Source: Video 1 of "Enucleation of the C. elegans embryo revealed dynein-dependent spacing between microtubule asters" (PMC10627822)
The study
The authors use genetics to make C. elegans embryos that lack chromosomes but keep centrosomes, and study how centrosomes position themselves relative to each other.

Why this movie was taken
It shows the control and the two single treatments that are combined to make such embryos. Three embryos side by side: left, control; middle, embryo from a control hermaphrodite mated with emb-27(g48ts) mutant males (targets the sperm chromosomes); right, klp-18 (RNAi) embryo (targets the oocyte chromosomes). All carry three GFP markers in one grey channel: γ-tubulin (TBG-1; centrosomes), histone H2B (chromosomes) and a PH-domain membrane marker (cell membranes). In the first five frames, yellow arrows mark centrosomes, arrowheads pronuclei, and circles polar bodies. Control grown at 16 °C, the others at 25 °C; all imaged at 18–22 °C. Each frame is a z-maximum projection of 61 or 71 planes 0.5 µm apart; one frame per minute for 2 h (printed clock reads h:min; time 0 is the start of imaging). Scale bar 10 µm.

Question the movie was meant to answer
How do pronuclei, centrosomes and cell division behave in each treated embryo compared with the control?

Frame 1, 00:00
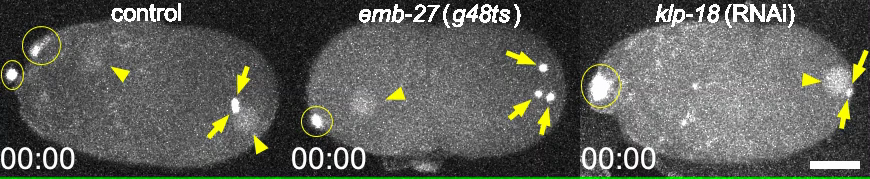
These are three one-cell *C. elegans* embryos. The oocyte normally contributes a haploid pronucleus and sheds its surplus chromosomes into polar bodies. The sperm brings a second pronucleus and the centrioles, which recruit maternal γ-tubulin to become two centrosomes. Microtubules from these centrosomes normally bring the pronuclei together, centre them and build the spindle. The treatments each remove one chromosome set, testing what centrosomes do when a nuclear partner is missing.

The control is before pronuclear meeting: the oocyte pronucleus is faint near the polar bodies at the anterior, while two TBG-1-rich centrosomes, still close together, sit beside the sperm pronucleus at the posterior.

EMB-27 is an APC/C subunit needed for meiotic chromosome segregation, and mutant males can make anucleate sperm. Accordingly, this embryo has only the oocyte pronucleus. Three separated posterior centrosomes lie free of any visible nucleus, so the sperm probably delivered extra centrioles after faulty meiotic divisions.

KLP-18, a kinesin-12, makes the acentrosomal oocyte spindle bipolar. Here a large H2B mass sits in the polar body and no oocyte pronucleus is seen, suggesting that all the maternal chromosomes were expelled. The sperm pronucleus remains posterior with its two small centrosomes, which look less mature than the control's.

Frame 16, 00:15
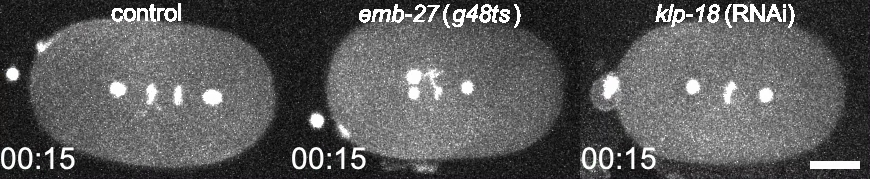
All three embryos enter first mitosis, so neither a sperm nor an oocyte pronucleus is individually required. TBG-1 brightens and spreads at the centrosomes, showing that they mature by recruiting pericentriolar material.

In the control, the oocyte pronucleus migrates posteriorly past the pseudocleavage furrow and meets its partner by 00:08. The pair centres, chromosomes condense, and by 00:15 two chromosome sets are separating in anaphase.

The emb-27-fathered embryo's centrosomes spread far apart by 00:05, before any nucleus reaches them, so nuclear attachment is not needed for this separation; cortical or cytoplasmic pulling probably drives it. They then gather around the arriving oocyte pronucleus. With two poles anterior and one posterior, the chromosomes form a bent, branched array, indicating a tripolar spindle.

In the klp-18 embryo, the sperm pronucleus moves to the centre alone with its centrosomes, probably pulled along their microtubules by dynein. Its chromosomes form one compact plate in a bipolar spindle, consistent with metaphase.

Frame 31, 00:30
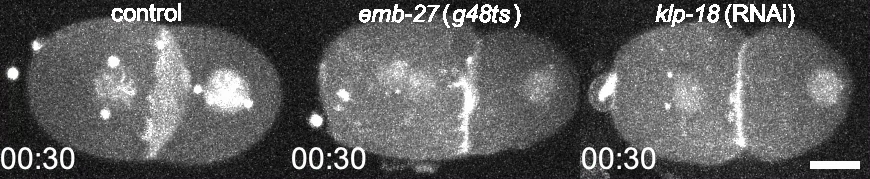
All three embryos complete first mitosis and divide once into AB and P1, then dismantle and rebuild their centrosomes. The control divides by 00:18 and klp-18 by 00:22. The posterior TBG-1 mass flattens before fading, consistent with strong cortical pulling on a weakening pericentriolar matrix. Nuclei reform, and small TBG-1 foci reappear as daughter centrosomes prepare the next spindle.

By 00:30 control AB chromatin is condensing between centrosomes on opposite sides of the nucleus. P1's pair lies roughly along the anterior–posterior axis, consistent with its known nuclear rotation, though the turn itself is not resolved. The klp-18 embryo lags: AB's two small centrosomes share the anterior side of its nucleus.

In the emb-27-fathered embryo, two poles enter AB and one enters P1, so a single furrow suffices. Only a small chromosome mass visibly moves posteriorly, and AB then contains more than one nuclear body, supporting tripolar missegregation. Its large anterior centrosome persists to 00:25, longer than the control's.

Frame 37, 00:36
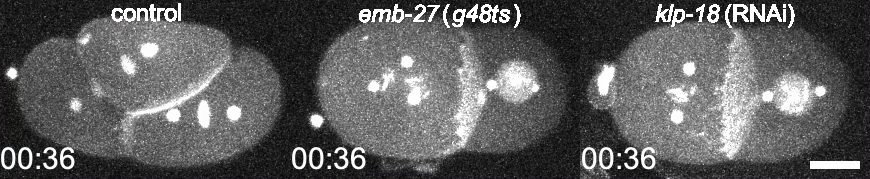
The second cell cycle reaches mitosis in all three embryos, with AB ahead of P1. In the control, AB chromosomes align at 00:32 and separate by 00:34. AB's transverse spindle then swings oblique as it elongates, probably confined by the eggshell, and AB cleaves by 00:36. P1 reaches metaphase only at 00:35, its spindle along the anterior–posterior axis. In other work, this delay reflects unequal inheritance of PLK-1 and checkpoint activity.

The klp-18 embryo now resolves P1 rotation: its centrosomes lie across the axis at 00:33 and along it by 00:35, probably turned by cortical dynein. AB's pair moves to opposite sides of its nucleus, and condensed chromosomes appear between them. One paternal set therefore supports both division axes.

In the emb-27-fathered embryo, P1's centrosomes also turn onto the axis. AB has at least three TBG-1-rich poles among scattered chromosome groups, so multipolarity persists. Two inherited poles should give four after duplication; one may be hidden in projection.

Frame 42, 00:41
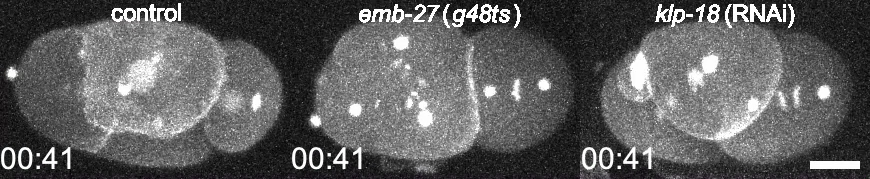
The second division finishes in the control and is under way in both treated embryos. Control P1 enters anaphase at 00:37 and by 00:40 has cleaved into a larger EMS and smaller P2, completing the four-cell stage. P2's TBG-1 mass flattens into a disc, as after first mitosis, while chromatin decondenses in the reforming nuclei.

In the klp-18 embryo, AB chromosomes separate at 00:39. The spindle then skews and AB cleaves by 00:40. P1 follows, reaching anaphase at 00:41, so the AB-before-P1 order survives with only paternal chromosomes. The expelled maternal chromatin stays outside the spindles, as a condensed mass in the polar body.

In the emb-27-fathered embryo, P1, which inherited one pole, builds a bipolar spindle with a single plate. AB's three visible poles spread apart from 00:40 while chromosomes scatter unequally toward them, consistent with multipolar anaphase driven partly by cortical pulling. AB shows no clear furrow yet, and a fourth pole remains unseen.

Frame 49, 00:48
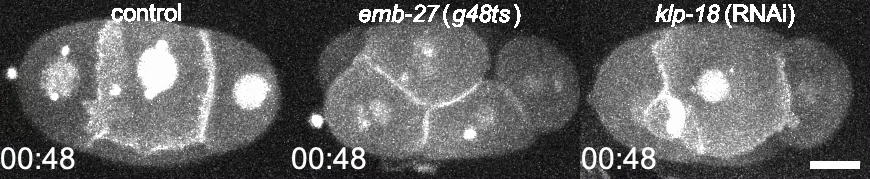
Both treated embryos complete their second division, while the control moves through four-cell interphase. Its nuclei swell as chromatin decondenses and histone H2B signal accumulates, and ABa's two small centrosomes separate around its nucleus. The very bright central nucleus belongs to ABp, with a centrosome at each end; EMS lies deeper beneath it, where its nucleus is not resolved.

In the emb-27-fathered embryo, several poles specify several furrows: AB splits into at least three lobes by 00:43–00:44, each probably cleaved between neighbouring asters. P1 separates two equal-looking chromosome sets from 00:42 and cleaves by 00:46, so at least five cells are present. AB's descendants re-form small, uneven nuclear bodies, as expected after scattered segregation. A focus appearing at AB's anterior edge at 00:43–00:44 may be the missing fourth pole, or a polar body.

The klp-18 embryo's P1 also cleaves by 00:46, giving four cells. Paternal chromatin decondenses into a swelling nucleus flanked by small centrosomes, whereas the expelled maternal chromatin stays compact in a membrane-bound polar body wedged between blastomeres.

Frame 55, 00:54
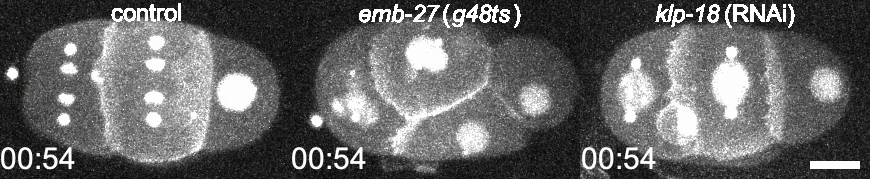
The third cycle's AB-lineage mitosis begins, fastest in the control. ABa's chromatin resolves into separate condensed chromosomes at 00:51, aligns at 00:52 and splits at 00:53. ABp follows within about a minute, so both are in anaphase at 00:54, with parallel spindles across the anterior–posterior axis, as expected for AB sisters. P2 stays in interphase with a large, round nucleus, preserving its lineage delay.

The klp-18 embryo lags by several minutes: two nuclei enlarge and brighten while TBG-1 accumulates at centrosomes on their opposite sides, indicating prophase. Paternal chromatin thus continues cycling; the polar body chromatin remains compact.

In the emb-27-fathered embryo, AB's descendants contain lobed or multiple nuclear bodies, probably from scattered chromosomes. The central cell's lobed nucleus is still intact, but the most anterior visible cell's bodies become clumpy beside bright foci at 00:53–00:54, suggesting that its chromosomes are already condensing. P1's apparent daughters each have one round nucleus, matching their bipolar division.

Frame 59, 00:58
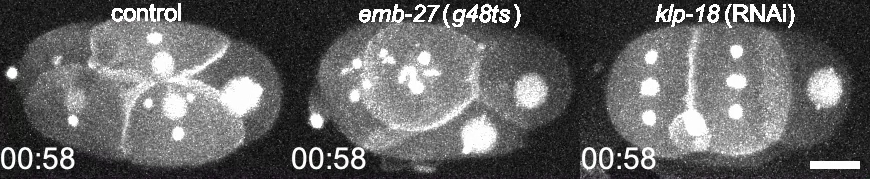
The control AB pair completes its third division while both treated embryos enter mitosis. ABa furrows by 00:55 and ABp by 00:56; sister nuclei then decondense and TBG-1 fades in ABa's daughters. Each sister pair skews along the anterior–posterior axis, consistent with the known chiral tilt that breaks left–right symmetry. Two small foci flanking an ABp daughter nucleus along that axis are probably EMS centrosomes showing through; P2's nucleus stays intact.

In the klp-18 embryo, chromosomes resolve at 00:55 and form plates by 00:57, about five minutes behind the control. Both AB spindles are bipolar and transverse, so paternal chromosomes still support orderly division; P2 remains later.

In the emb-27-fathered embryo, the most anterior visible AB descendant scatters chromosomes around two bright foci, probably poles, from about 00:55. The central cell's large, lobed nucleus breaks down only at 00:58. Its chromosomes still form a branched array, but just two TBG-1-rich poles flank them, so extra poles were probably not passed to this cell. P1's daughters keep single, intact nuclei; the anterior one is brightening first, as expected for EMS before P2.

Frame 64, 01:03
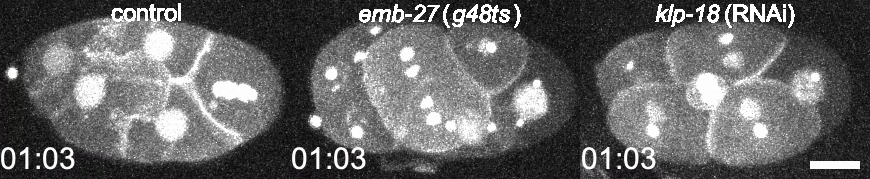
The AB lineages leave their third mitosis as the posterior cells enter theirs. In the control, AB granddaughter nuclei swell in interphase. The two foci assigned to EMS move from about 8 to 16 µm apart by 01:00, consistent with anaphase elongation, although its chromosomes stay hidden. P2's nucleus breaks down at 01:00. Its chromosomes gather into a compact mass by 01:02, then stretch into a bar of about 9 µm along the anterior–posterior axis by 01:03, either a plate flanked by poles or early anaphase.

In the klp-18 embryo, both AB spindles enter anaphase at 00:59, furrow from 01:00, and re-form nuclei by 01:03. Daughters skew as in the control, while the chromatin-filled polar body shifts between them. P2 remains in prophase.

In the emb-27-fathered embryo, the central cell's branched array forms a plate in a bipolar spindle by 01:00 and enters anaphase by 01:02. The lower anterior cell also has two main poles, which move from about 7 to 12 µm apart between 01:00 and 01:03, but only small chromatin pieces lie between them and some stay outside. Bipolarity therefore returns before the chromosome content is repaired. A neighbouring deep cell shows a TBG-1 focus beside a small chromatin body. EMS and P2 carry centrosomes on opposite sides of their nuclei, nearing mitosis.

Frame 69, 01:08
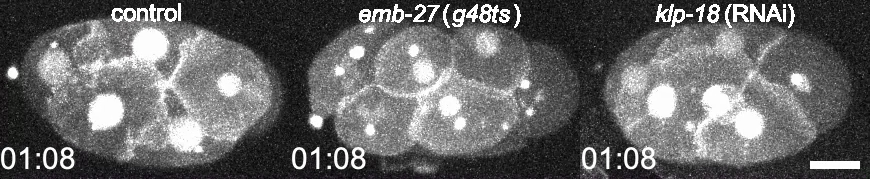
The posterior lineages now pass through mitosis while AB descendants begin another cycle. In the control, P2's bar contracts from 01:04 into one round, re-forming nucleus by 01:05, so P2 has probably divided with its sister stacked out of sight. AB granddaughter nuclei enlarge and small TBG-1 foci sharpen at their edges by 01:07–01:08, indicating prophase.

In the klp-18 embryo, P2's nucleus breaks down around 01:06; separate chromosomes gather into a compact oblique bar by 01:08, probably metaphase. AB granddaughter nuclei swell meanwhile, so paternal chromatin decondenses normally.

In the emb-27-fathered embryo, the central cell furrows at 01:04, cleaves by 01:05 and re-forms single sister nuclei, confirming its bipolar division. The lower anterior cell also cleaves between its two poles by 01:06, but its sparse chromatin stays faint and divided. EMS's nucleus disappears at 01:04, and faint paired bars at 01:05 suggest anaphase; P2 follows, with scattered condensed chromosomes near its poles at 01:08. In the neighbouring deep cell, chromatin expands into one nucleus while its TBG-1 focus fades.

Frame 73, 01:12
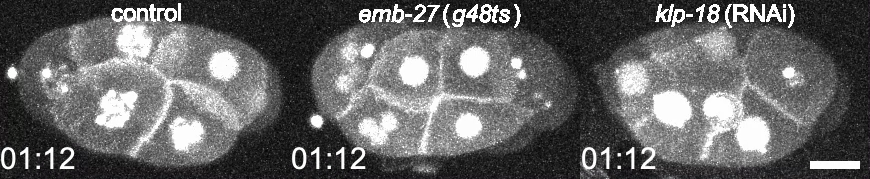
The control AB granddaughters enter their fourth mitosis nearly together, while both treated embryos finish P2 mitosis. TBG-1-rich centrosomes bulge from opposite sides of the largest control nucleus by 01:09–01:11. At 01:12 three AB nuclei resolve into clumped, condensed chromosomes, and the anterior one already has chromosomes between two poles. The P2-derived nucleus stays round, so the lineage delay persists.

In the klp-18 embryo, P2's chromatin stretches obliquely at 01:09, probably in anaphase. By 01:12 a focus sits beside faint, diffuse chromatin, suggesting a centrosome and a re-forming nucleus; the sister is not clear. AB nuclei keep swelling, and one becomes angular at 01:12, roughly where the control stood four minutes earlier.

In the emb-27-fathered embryo, P2's scattered foci resolve into two separating pairs by 01:11, consistent with a chromosome set and pole on each side in bipolar anaphase. The central cell's daughters shed their bright TBG-1 foci as single round nuclei grow, whereas more anterior cells rebuild several small nuclear bodies, the legacy of multipolar segregation.

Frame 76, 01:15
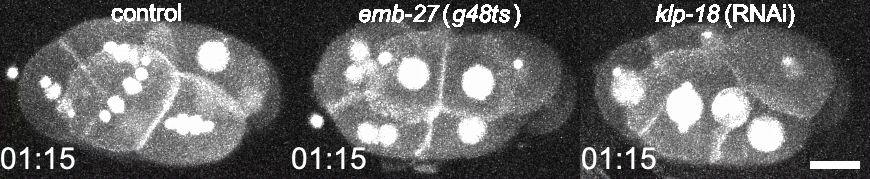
The control's AB granddaughters pass from chromosome alignment into anaphase almost in unison. Chromosomes in the central cell form a compact plate between two TBG-1-rich poles at 01:13 and part by 01:15. The neighbouring cells reach the same transition within about a minute, and even the anterior one, ahead at 01:12, separates its chromosomes only now. The P2-derived nucleus stays round and intact.

In the klp-18 embryo, the largest AB nucleus becomes lemon-shaped as centrosomes project from opposite poles, resembling the control about four minutes earlier. Two other nuclei show an edge focus, so AB prophase is advancing. The P2 daughter's centrosome shrinks beside dim chromatin, consistent with pericentriolar disassembly after mitosis.

In the emb-27-fathered embryo, one of the two foci beside P2's former spindle turns diffuse at 01:13 while the other stays compact, supporting the chromosome-and-pole pairing. Large nuclei grow slightly, but no cell enters mitosis; one anterior cell now holds two similar round nuclei, consistent with earlier missegregation.

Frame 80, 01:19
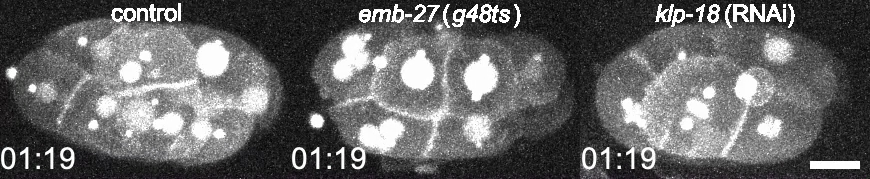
Most of the control's AB granddaughters finish their fourth mitosis while klp-18 AB cells enter theirs, so the paternal-only lineage still cycles in order but about six minutes late. In the control, chromosome sets and their TBG-1-rich poles are well apart by 01:16. A membrane partitions the central cell by 01:17, then sister nuclei begin decondensing. Small bumps on the P2-derived nucleus by 01:19 suggest centrosomes preparing its delayed mitosis.

In the klp-18 embryo, the anterior and posterior AB nuclei resolve into condensed chromosomes at 01:17. The central cell's centrosome axis turns oblique, and its chromosomes form a plate between two poles by 01:19, indicating bipolar metaphase. The P2 daughter's nucleus swells. Maternal chromatin remains a compact mass to one side of the polar body, whose membrane-bound cytoplasm makes the pale halo.

In the emb-27-fathered embryo, both large central nuclei become lemon-shaped with centrosomes at opposite ends, indicating bipolar prophase. The posterior one, in the cell that neighboured the central cell, leads; the anterior one, in the central cell's upper daughter, follows. Anterior multinucleate cells brighten without clear breakdown. P2's remaining compact focus fades beside a diffuse nucleus, supporting centrosome disassembly.

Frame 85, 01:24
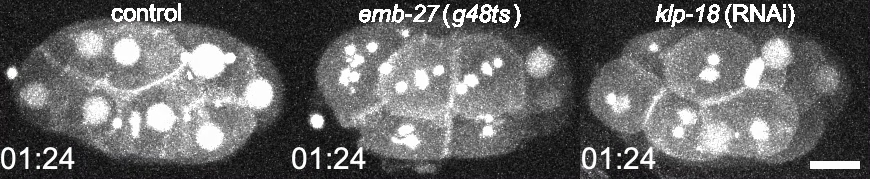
The emb-27-fathered embryo's AB lineage now enters mitosis, while klp-18 AB granddaughters leave theirs. In the former, the posterior large central nucleus releases condensed chromosomes at 01:21 and the anterior one at 01:22. Both build bipolar spindles: by 01:24 the posterior cell has two chromosome sets between two TBG-1-rich poles (anaphase), and the anterior has one plate (metaphase). The multinucleate anterior cells follow at 01:23. Their nuclear bodies break down almost together, probably under shared cytoplasmic CDK activity, but chromosomes scatter among several foci. Orderly and disordered lineages thus coexist.

In the klp-18 embryo, the central plate splits by 01:21, still about six minutes behind the control; a membrane separates the daughters by 01:23. The anterior and posterior cells also reach anaphase around 01:21.

In the control, AB-derived nuclei swell in interphase. A plate appears between TBG-1 foci at 01:23, probably in an EMS daughter. The P2-derived nucleus shows clear opposed centrosomes but remains intact, in late prophase.

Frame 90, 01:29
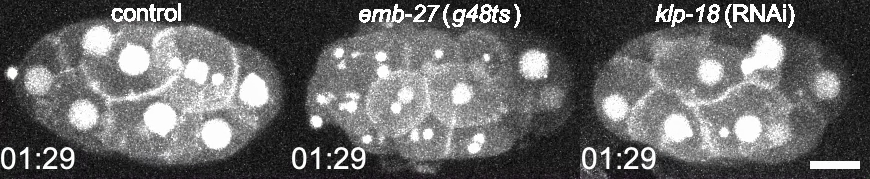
Posterior lineages take over mitosis in the control as AB-derived nuclei continue interphase. The probable EMS daughter's plate splits at 01:25. The large P2-derived nucleus, probably C, breaks down by 01:27. Its chromosomes form a plate between two poles by 01:28, and begin to part or tilt at 01:29. The posterior-tip nucleus, perhaps P3, turns angular as centrosomes press on it.

In the emb-27-fathered embryo, both bipolar central cells complete anaphase and cleave by 01:27, and round nuclei begin re-forming. The lower anterior cell resolves its scattered chromosomes into two bars between two poles at 01:27, so multinucleate cells are not always multipolar. In the most anterior region, four poles lie as two pairs, each spreading apart with small, unequal chromatin between. This probably represents two overlapping bipolar cells, although one four-pole cell cannot be excluded. A separate compact body beside them has stayed condensed since before 01:08, probably a polar body.

In the klp-18 embryo, AB daughters expand single nuclei and TBG-1 foci fade. A dim nucleus between two of them disappears by 01:28, leaving small foci, possibly an EMS daughter entering mitosis about five minutes late.

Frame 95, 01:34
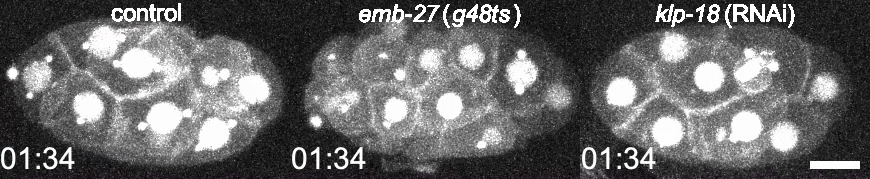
The control runs two lineage clocks at once: the P2-derived cell, probably C, finishes mitosis as the AB descendants begin their next. C's plate parts by 01:30, when two chromosome sets lie in line between two TBG-1 poles. The sets move apart, a membrane separates the daughters by 01:33, and the posterior daughter's chromatin starts decondensing. From 01:32 to 01:34 centrosomes enlarge on several AB-derived nuclei, consistent with near-synchronous prophase. The probable P3 nucleus stays intact.

In the klp-18 embryo, the corresponding P2 daughter breaks down its nucleus only at 01:34, about seven minutes later, exposing condensed chromosomes beside TBG-1 poles. AB nuclei stay round.

In the emb-27-fathered embryo, the bipolar central cells' daughters rebuild four single, swelling nuclei. The large posterior nucleus, which grew from one of P2's separated chromosome sets and is probably C, enters prophase: its centrosomes move from one side to opposite ends by 01:31 and enlarge. In the lower cell, chromatin decondenses. Membranes now enclose the most anterior poles in separate small cells by 01:32, each with faint or uneven chromatin, so cytokinesis proceeds despite chromosome loss.

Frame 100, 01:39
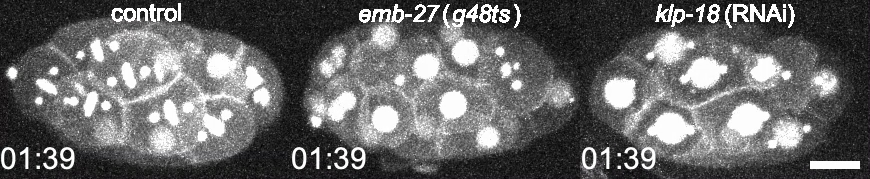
The control's AB descendants move almost in unison from prophase to metaphase. The uppermost anterior cell breaks down its nucleus first, by 01:37. Neighbours follow within one or two minutes, and by 01:39 several compact plates lie between paired TBG-1 poles. The probable P3 nucleus narrows into a bar by 01:38 and then appears as two adjacent bodies, consistent with mitosis, though plate, poles and separating sets are hard to distinguish. A C daughter meanwhile expands its nucleus.

In the klp-18 embryo, AB nuclei become lemon-shaped as centrosomes project from opposite sides at 01:38–01:39, about five minutes behind the control. The P2 daughter's chromosomes form a short bar at 01:35, then its small foci spread apart. This suggests anaphase, but an overlapping nucleus obscures the sets.

In the emb-27-fathered embryo, the large posterior P2-derived nucleus breaks down by 01:37 into small bodies. By 01:39 its chromatin lies across the axis between two poles about 7.5 µm apart, consistent with alignment in a bipolar spindle rather than anaphase. The central cells' four nuclei keep growing in interphase.

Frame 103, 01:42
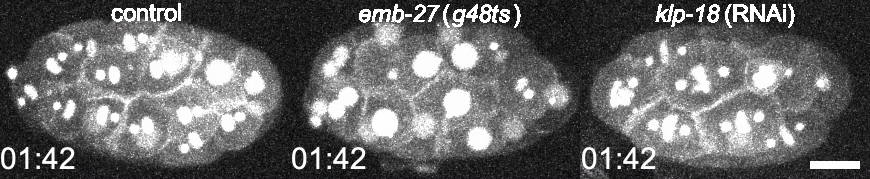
The control's AB descendants pass from metaphase into anaphase almost in unison, while their klp-18 counterparts only now break down their nuclei. In the control, most plates split within the minute to 01:40, and the most posterior follows by 01:41. Each chromosome set then lies close to its TBG-1 pole as the spindle lengthens, consistent with known anaphase B in these embryos. The two probable P3 bodies resolve into one rounding body by 01:42, so mitosis has probably ended, with its sister hidden or dim.

In the klp-18 embryo, the posterior AB nucleus and a dimmer neighbour lose their outlines at 01:41, and others follow by 01:42. Several cells already form plates between two poles, while the central and anterior chromosomes remain clumped. The lag is still roughly four minutes.

In the emb-27-fathered embryo, the large posterior cell enters bipolar anaphase at 01:40, when two chromosome sets fall in line between its poles. The poles move from about 7.5 to 11 µm apart by 01:41, each with one set, and one set then turns diffuse. Central nuclei become slightly pointed at 01:42, perhaps early prophase.

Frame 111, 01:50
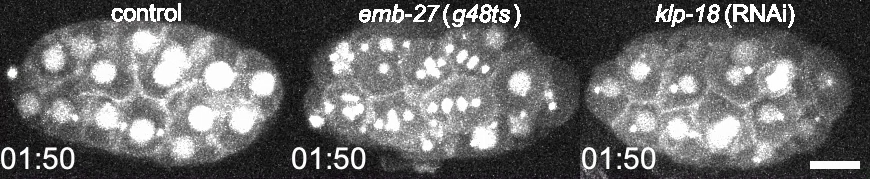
The emb-27-fathered embryo's orderly central cells now divide again, while AB descendants in the other two embryos return to interphase. Centrosomes make the four central nuclei lemon-shaped by 01:45–01:46. Two break down by 01:47, and all four have done so by 01:49. By 01:50 at least two cells show two chromosome sets between two TBG-1-rich poles in a straight line, so bipolar anaphase follows breakdown by only about three minutes. These cells last divided around 01:24, making their cycle similar to the control's roughly 25 minutes. The multinucleate anterior cells also resolve scattered foci by 01:50, so disorder persists beside normal timing.

In the klp-18 embryo, plates have split by 01:45, about four to five minutes behind the control. Membranes separate the central daughters by 01:47; chromatin then decondenses into single nuclei, each beside a shrinking TBG-1 focus. Control nuclei, already re-forming at 01:45, swell into large spheres.

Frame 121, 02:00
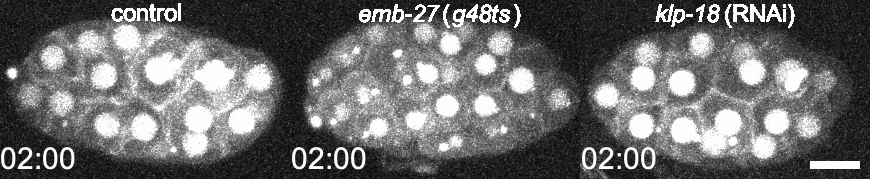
The emb-27-fathered embryo leaves its latest mitosis with single, orderly nuclei only in part of the embryo. In the central cells, separated chromosome sets round up by 01:53, nuclei re-form beside TBG-1 foci by 01:55, and by 02:00 they are large single spheres whose foci have faded, consistent with faithful segregation followed by pericentriolar disassembly. A ventral neighbour, probably an AB-lineage cell descended from the first bipolar central cell, enters mitosis later: centrosomes flank its nucleus by 01:51–01:52, the nucleus breaks down by 01:53, a plate lies between two poles at 01:55, and two pole-and-chromosome pairs separate by 01:57. One set is decondensing by 02:00. The anterior cells instead retain many small, uneven bodies, consistent with chromosomes lost and scattered in earlier divisions; crowding in projection hides how many poles each cell used.

The klp-18 embryo's AB descendants swell their paternal-only nuclei to roughly control size (median about 4.8 against 4.6 µm sixteen minutes after anaphase) as TBG-1 foci shrink. The control's AB descendants remain in interphase; irregular chromatin near two nuclei may be deeper cells dividing, hidden by overlap.

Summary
Sperm centrioles recruit maternal γ-tubulin to form centrosomes, which organise microtubules that move nuclei, build spindles and place furrows. In the control, pronuclei meet by 00:08, chromosomes separate at 00:15 and the zygote cleaves by 00:18. AB then divides before P1, and AB descendants enter anaphase in near-synchronous waves around 00:34, 00:53, 01:15 and 01:40. P2 descendants divide later.

The klp-18 embryo begins with a sperm pronucleus, two centrosomes and apparently all maternal chromatin in a polar body. It enters anaphase at 00:18 and cleaves by 00:22, then repeats bipolar divisions in the same order, about four to six minutes behind.

The emb-27-fathered embryo begins with an oocyte pronucleus and three free centrosomes. They spread from about 6 to 17 µm apart by 00:04, then capture the nucleus in an apparently tripolar spindle. P1 receives one pole and divides normally. AB receives two, scatters its chromosomes around at least three poles and splits into at least three lobes by 00:44. In the next mitosis, the two AB descendants that can be resolved each show two main poles. Many anterior cells still carry small, uneven chromatin to 02:00, while other cells divide regularly with single nuclei.

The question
The movie answers this partly. Either pronucleus alone supports mitosis: the sperm pronucleus centres with its centrosomes in klp-18, and the oocyte pronucleus joins initially free centrosomes in the emb-27-fathered embryo (00:00–00:15). The klp-18 divisions resemble the control's (00:30–00:48, 01:12–01:42). The emb-27-fathered embryo shows that centrosomes can separate without a nucleus (00:00–00:05), but its third centrosome confounds the effect of losing sperm chromosomes with that of extra poles (00:15–00:44). One embryo per condition, different growth temperatures and an arbitrary time zero limit comparisons. Projection hides some cells, and no embryo here lacks both chromosome sets.

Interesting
1. Bipolarity returns one cycle after AB's multipolar division. The central cell divides in two at 01:02–01:05, and the lower anterior cell separates two main poles while carrying only small chromatin pieces. Each lobe may simply inherit one centrosome, so pole number recovers although lost chromosomes cannot. The central cell's upper daughter and a neighbouring cell divide bipolarly again at 01:24, as do at least two of their four daughters at 01:50. I am confident of these divisions, not the cause. Centriole labelling and lineage tracing would test it.

2. Cycle length seems insensitive to ploidy. The klp-18 lag is about three minutes at first anaphase, five to six in the next three divisions and four in the fifth, so it does not keep growing and part of it may be a starting offset. Its probably haploid AB nuclei reach about 4.8 µm, against 4.6 µm in the control at the same time after anaphase. Cytoplasm may set both timing and nuclear size. My confidence is moderate; test by aligning temperature-matched embryos at first anaphase and measuring nuclear volumes.

3. Multinucleate anterior cells enter mitosis at 01:23, close to their bipolar neighbours, and their nuclear bodies break down together. Scattered chromosomes therefore impose no obvious delay, perhaps because the early checkpoint is weak. My confidence is moderate, since overlap blurs breakdown and anaphase. Test by timing mitosis in single cells with and without MDF-1 or MDF-2 (the worm MAD1 and MAD2).

